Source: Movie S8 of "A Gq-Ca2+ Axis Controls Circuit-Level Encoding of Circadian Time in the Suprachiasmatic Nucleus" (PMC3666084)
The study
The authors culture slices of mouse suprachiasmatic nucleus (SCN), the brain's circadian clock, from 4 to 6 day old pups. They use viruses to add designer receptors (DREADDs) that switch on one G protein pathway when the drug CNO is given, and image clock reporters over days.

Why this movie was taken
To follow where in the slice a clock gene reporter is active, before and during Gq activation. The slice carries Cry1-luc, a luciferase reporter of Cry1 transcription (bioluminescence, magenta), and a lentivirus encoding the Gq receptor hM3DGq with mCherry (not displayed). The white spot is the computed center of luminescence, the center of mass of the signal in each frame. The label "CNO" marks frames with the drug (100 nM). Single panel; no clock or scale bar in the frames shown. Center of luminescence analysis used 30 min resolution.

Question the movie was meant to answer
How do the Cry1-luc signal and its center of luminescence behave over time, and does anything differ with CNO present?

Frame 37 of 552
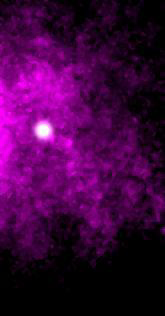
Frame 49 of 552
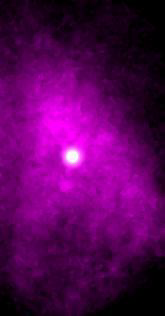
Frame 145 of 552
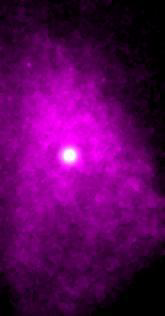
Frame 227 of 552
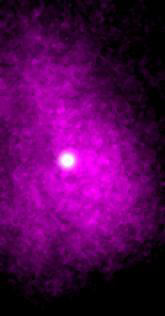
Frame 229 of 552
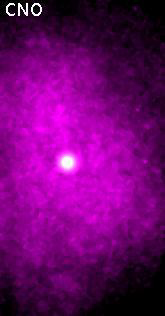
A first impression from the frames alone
The center of luminescence appears to circulate the opposite way in the first CNO cycles. Seen: at baseline the center leaves the flank along a lower path, climbs on the side opposite the flank and returns along a higher path (32, 37, 48, 63; also 126, 142, 145, 158). In the first two CNO cycles it climbs on the flank side and descends on the opposite side (268, 277, 283, 293, 299, then 315, 331, 346, 362, 378). At similar heights it is nearer the flank when climbing (268) and nearer the opposite side when descending (293). The sense of rotation is therefore reversed, although upper-central cells still hand over to the flank. Later loops are too narrow to judge. Inference: lower tissue on the opposite side now gains output before the flank takes over, so the ensemble path reverses without a reversed cell order. The notes describe narrowing and lowering of the path, not its handedness. Positions are read by eye from sampled frames, and the loops in CNO are small.

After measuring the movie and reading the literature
Clock-signal loop flips direction around drug addition
In one brain-clock slice the daily loop traced by the centre of Cry1 light runs the opposite way in the first two full drug cycles, but the loop was already collapsing, and by some measures already reversed, the day before the drug, so the drug cannot be named as the cause.

The tests that would tie this reversal to the drug cannot be run: the paper supplies one Cry1-luc slice and no vehicle movie. The one test of timing that could be run came out against the drug.

What is seen is this. The centre of Cry1 light makes one loop a day, between a dorsomedial position at the trough of total light and a ventrolateral one near the peak. I tracked the white spot in every frame and measured the signed area of each loop. In three of four baseline cycles the centre climbs on the medial side and returns nearer the flank, +446, +399 and +288 px2. In both of the first two full CNO cycles it does the opposite, -94 and -66 px2, and that sign holds in 24 of 24 combinations of crop and threshold. The next loop is not reversed and the rest are within noise.

The loop was closing before CNO. A moving one-day area falls from 492 to 68 by frame 199, and the last drug-free cycle is already reversed in 8 of 24 crop and threshold variants and in 8 of 8 intensity offsets. The authors' plot shows the same narrowing from day -3 to day -1. Handedness also differs between slices: Per2:luc movie S7 turns the other way in 7 of 7 baseline cycles and shrinks to almost nothing under CNO, with a weak opposite loop only in the last window, while both nuclei of untreated S3 turn like the S8 baseline. Reporter and slice cannot be separated.

Regional timing does change, as far as normalised frames allow. Before CNO the upper-central tissue leads the flank by 1-2 h; in CNO it peaks with it. Lower medial tissue leads by 1-2.5 h for three cycles, and its share of light peaks 8 h ahead of the flank's in CNO cycles 1-2. That supports the reader's idea about lower medial output, but not an unchanged cell order. In a harmonic model, CNO amplitudes alone or CNO phases alone reverse the loop, phases more strongly, so loop sign is a poor reading of wave direction. The cause is untested.

The paper reports a compressed, ventrally displaced path and plots these loops without saying which way they turn. Neonatal slices are known to hold several wave directions and to switch when disturbed. What is left as new is a signed area in one slice. I read it as a real, minor feature of loops crossing zero area, with about one chance in seven that Gq truly turns the wave.

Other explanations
(a) CNO/Gq turns the wave axis from dorsal-ventral towards medial-lateral and the reversed loop is its sign: about 15%. For: block phase maps change between baseline 4 and CNO 1-2; phase swap gives the larger effect; last S7 window is opposite to its baseline. Against: pre-CNO decline and sign change, no clean flip in S7, later loops near zero.
(b) Culture time or medium disturbance acting on a multistable neonatal wave: about 12%. For: PMC4759822. Against: there a timed 38.5 C pulse was needed; no vehicle movie to test it here.
(c) Display, cropping or registration artefact: about 3% for CNO cycles 1-2 (24 of 24 variants keep the sign). Light at the cropped left edge does change loop size, so contamination of the dim medial timing is not excluded.

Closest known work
Nearest: PMC3666084 (opened), same data, reports compression and ventral shift, not rotation; and PMC4759822 (opened), neonatal Per2-luciferase SCN slices support several wave modes and directions, including a rotating pinwheel, switched by a temperature pulse; no Gq/CNO and no CoL loop. Left as new: only the signed loop area in one Cry1-luc slice.
Also opened: PMC7341843, CoL area of Cry1-luc in VIP and VPAC2 cells, no handedness in passages read; PMC4065364, review repeating the ventral shift; PMC4159586, names CoL as a method; PMC5770461, wave runs dorsomedial to ventrolateral, blurred in ClockD19; PMC12218236, dorsal lip leads, ventrolateral lags. PMC3162606, PMC9203024 and PMC9578605 were seen only in search lists.

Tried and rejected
Threshold, clipping or crop as cause of the sign in CNO cycles 1-2: rejected, 24 of 24 and 8 of 8. Tissue step: at most about 2 px, loops measured after it. Tracking noise: rejected for CNO cycles 1-2 only. Abrupt flip caused by CNO: weakened by baseline 4 (8 of 8 offsets and 8 of 24 variants already reversed) and the pre-CNO decline. Replication in S7: no clean flip, though the last window is opposite. Phases of the dim medial and dorsomedial edge in later CNO cycles are erratic and not relied on.

